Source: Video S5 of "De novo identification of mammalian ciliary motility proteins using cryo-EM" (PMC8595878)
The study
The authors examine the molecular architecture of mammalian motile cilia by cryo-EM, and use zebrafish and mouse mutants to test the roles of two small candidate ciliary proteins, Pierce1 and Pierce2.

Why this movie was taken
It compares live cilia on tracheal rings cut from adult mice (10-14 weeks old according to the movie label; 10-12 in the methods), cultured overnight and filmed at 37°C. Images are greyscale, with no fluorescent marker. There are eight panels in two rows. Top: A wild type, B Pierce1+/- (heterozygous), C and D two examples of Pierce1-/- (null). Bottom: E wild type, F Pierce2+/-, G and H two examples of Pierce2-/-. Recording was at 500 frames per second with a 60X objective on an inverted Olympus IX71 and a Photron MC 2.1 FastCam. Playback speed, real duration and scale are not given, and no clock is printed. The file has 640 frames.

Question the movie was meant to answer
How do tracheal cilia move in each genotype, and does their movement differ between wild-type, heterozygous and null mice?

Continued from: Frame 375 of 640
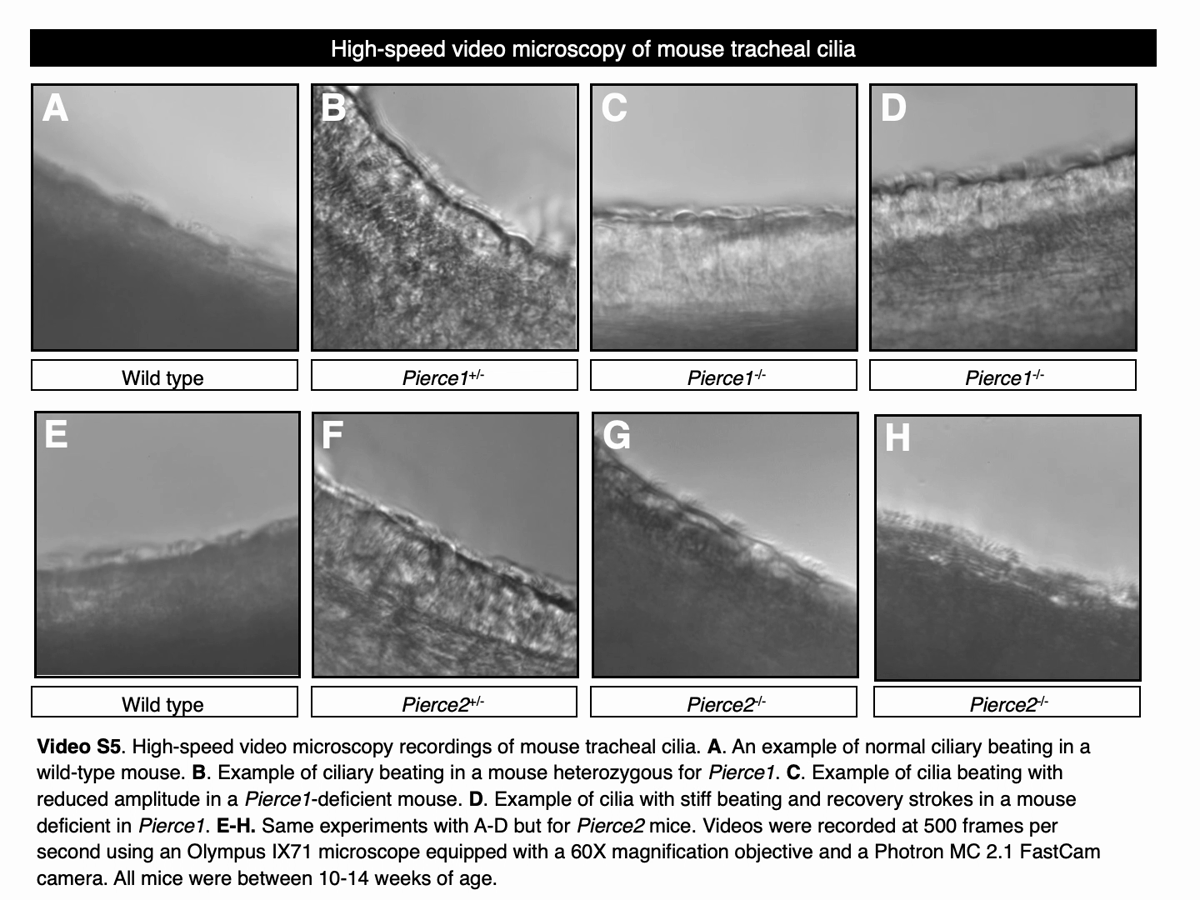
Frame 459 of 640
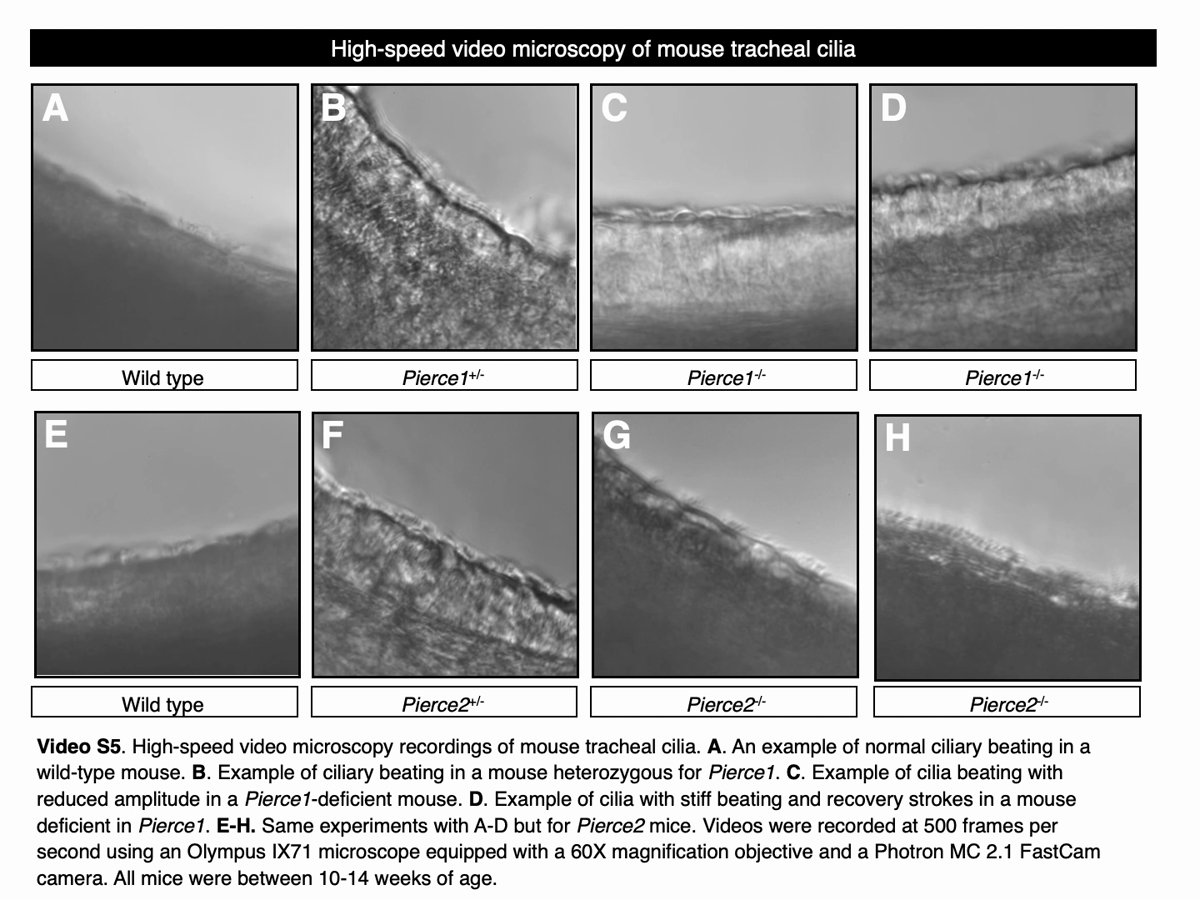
The beating state has not changed. Cilia keep bending over stationary tissue and dynein still powers both nulls at the same pace, except in the creeping stretch of the second Pierce2 null. The lower-row wild type no longer adds evidence, because its clip restarts at frame 379 and repeats its opening beats.

In the first Pierce2 null, tufts again move between low, erect and tilted postures, and the slow tuft at the end of the edge completes fewer than two beats while the middle ones complete about four. Fixed phase lags of a metachronal wave cannot persist between groups running at such different rates. Weak mechanical coupling across the bare surface between them could be the reason, whatever the genotype.

In the first Pierce1 null, cilia go on rippling between landmarks that stay put, including the fixed arch. Fixed landmarks do not show a small swing, so I would not take them as support for reduced amplitude. If outer arms are poorly anchored without Pierce1, the remaining dynein might bend each axoneme through a smaller angle, but no structure here tests that. The second Pierce1 null still reshapes its fringe, and its stiffness remains unresolved.

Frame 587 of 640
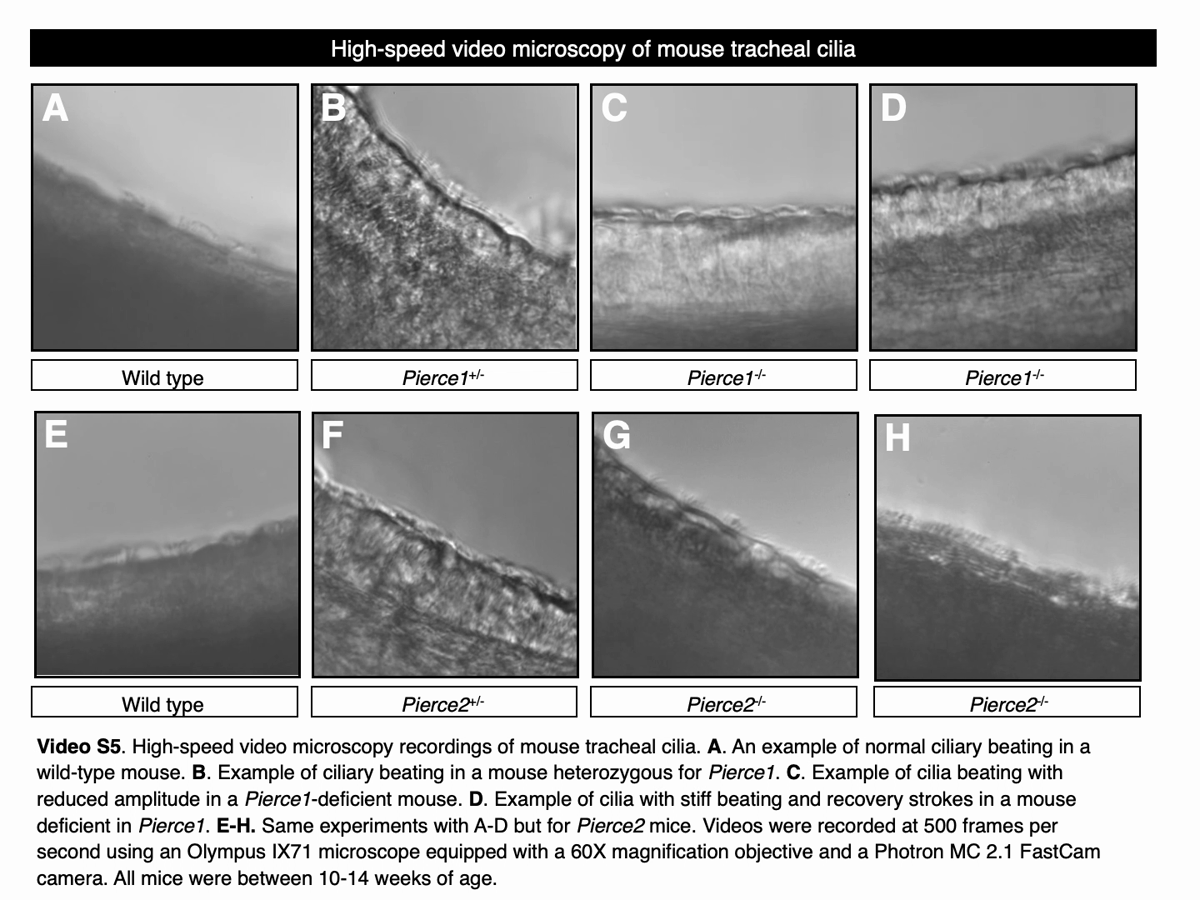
The beating state is unchanged where new footage is still shown. The first Pierce2 null goes on: splayed tufts rise from the same stretches of epithelium between lower, tilted phases, so these axonemes repeat a sizeable swing without Pierce2. The second Pierce2 null beats along most of its edge, but the stretch at its upper end still creeps. The Pierce2 heterozygote keeps its regular rhythm of about 35 movie frames.

The other rings begin to repeat themselves: both Pierce1 nulls, the Pierce1 heterozygote and the upper wild type return to their opening beats at frames 519-527, and the lower wild type did so earlier. Their continued motion after that cannot count as endurance. Up to the restart each showed a steady beat, about 23 cycles in the first Pierce1 null and about 30 or more in the second.

Each protein alone is therefore dispensable for steady beating in most cilia here, probably because enough outer arms stay docked and the remaining Pierce protein partly substitutes. Double-null cilia would test that. Stiffness in the second Pierce1 null, the amplitude of the first and the efficiency of mucus transport remain unresolved.

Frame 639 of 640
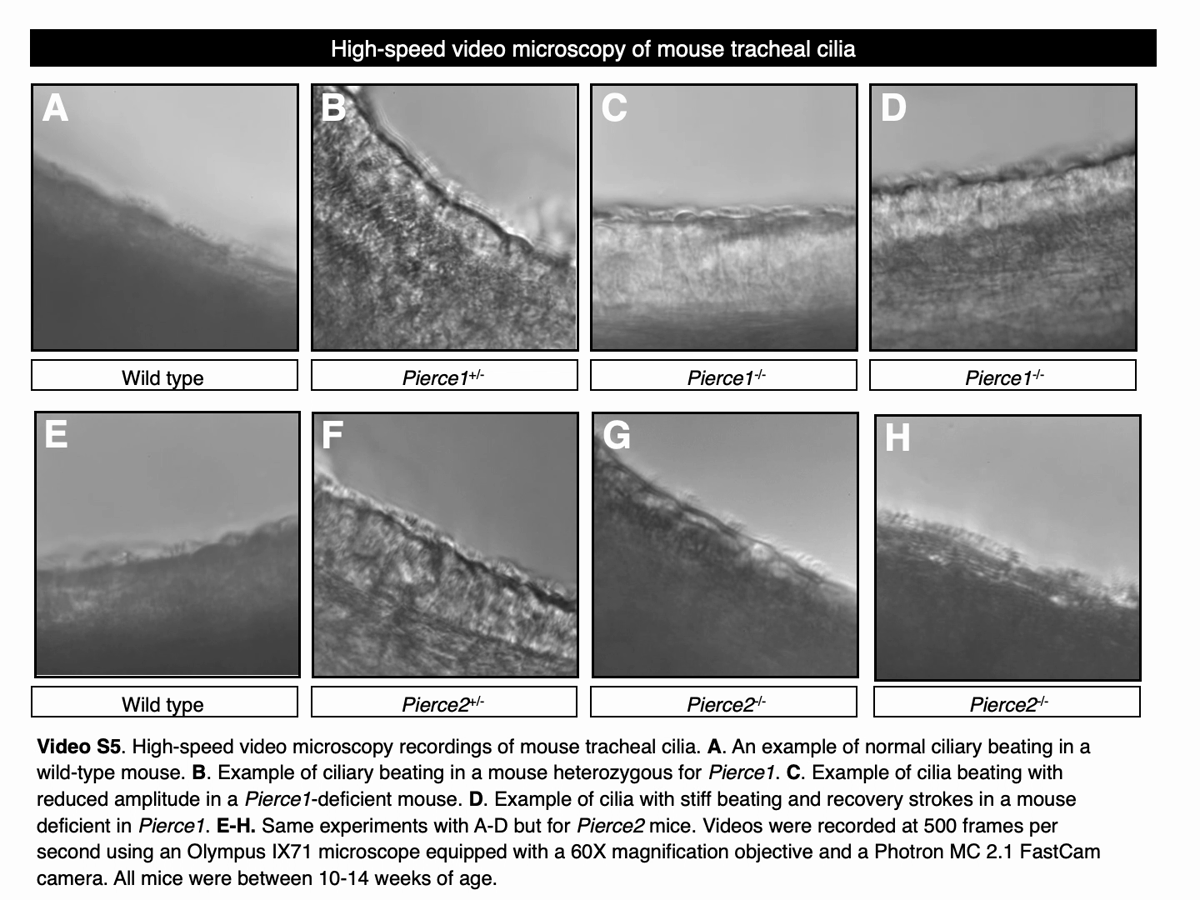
No ring changes state before the file ends, but little of this stretch is new. The second Pierce2 null restarts at frame 601 and the first at about 613, and the wild types, the Pierce1 heterozygote and the Pierce1 nulls are already repeating earlier beats. Only the Pierce2 heterozygote still shows fresh footage, and its fringe keeps cycling. Before its restart, the first Pierce2 null again swings its tufts between low and splayed postures. The upper wild-type fringe alternates raised and low clumps as at the start, so a low fringe is a passing phase there.

I made too much of the absence of rundown. The independent footage is only about 190 to 320 distinct images per ring. At 500 frames per second with none skipped that is 0.4-0.6 s; even if frames were skipped it is probably a matter of seconds, too short to test fatigue. Beating after overnight culture is the better sign that these cilia stay motile.

The movie thus supports motility without either protein, probably on partly retained outer arms. The amplitude defect in one Pierce1 null, the stiffness in the other and mucus transport remain undecided.

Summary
Airway cilia bend because dynein arms slide neighbouring doublet microtubules. Pierce1 and Pierce2 sit inside the A-tubule and contact the outer-arm docking machinery, so losing one could weaken dynein anchoring. All eight epithelia carry cilia and beat over nearly stationary tissue. Upper-row wild-type cilia fall from arched clumps (frame 1) to a low fringe (11), are back by 15 and repeat this about every 14 movie frames. In the first Pierce2 null, the middle tufts are splayed at 11-19, fall by 29, stand again by 37-39 and keep this rhythm of 20-22 movie frames. The first Pierce1 null ripples close to the surface about every 22 movie frames, and the second about every 14-18. The Pierce2 heterozygote cycles about every 35. Pace is steady in every beating group, but one stretch of the second Pierce2 null only creeps. Seven of the eight clips restart before the end (lower wild type at 379, upper row at 519-527, Pierce2 nulls at 601-613), so later motion there is repetition. Enough dynein, including some outer arms, probably stays docked in each null to power bending.

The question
The movie answers this partly. Cilia beat rhythmically in every genotype, so neither protein alone is strictly needed for motility. Pierce2-null cilia make repeated swings in the first example (11, 29, 39), though with unequal rhythms along the edge, and most of the second example beats. The caption's reduced amplitude in the first Pierce1 null is not established: its most prominent arch never moves and is probably a cell surface, its moving fringe is only slightly thinner than in the wild types, and the first Pierce2 null's is thinner still. I could not verify the second Pierce1 null's stiff stroke. Frequency can be counted only in images. The wild types take about 7 and 13 distinct images per beat, which at 500 frames per second would be about 70 and 38 Hz, against 19 ± 7 Hz for mouse airway at 37°C (PMC9178357). Recorded frames were probably skipped, perhaps unequally, so genotypes cannot be ranked by rate. One or two examples per genotype show no penetrance.

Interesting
1. In the first Pierce2 null, groups of cilia along one edge take about 10, 11, 13, 16 and 25 images per beat, each steady throughout. The wild types vary less, about 6-8 in one and 11-16 in the other. I am confident of the unequal rhythms within the ring, which exclude a fixed metachronal lag, but not of the cause. Cell-to-cell differences in retained outer arms could produce it, as could damage from cutting. Mapping rates in many rings, then counting outer arms in fast and slow cells by electron tomography, would test it.

2. The two Pierce1 nulls differ: about 10-12 images per beat in the low fringe of one and 7-9 in the tufts of the other. If their clips share one sampling rate, the first is slower. Confidence is low because sampling, viewing angle and focus may differ. Mouse CFAP53 loss gives a precedent, with outer arms largely kept in tracheal cilia but beat angle and frequency reduced (PMC7817014). Tracing single cilia in several mice at a known frame rate would test it.

3. One stretch of the second Pierce2 null drifts slowly from 1 to 599 while neighbours complete about twenty beats. I am fairly sure it lacks their visible rhythm, unsure why: immotile cilia pushed by neighbours, trapped mucus, local damage, or strokes toward the viewer. Viewing the same cells from above, with beads to report flow, would separate these.

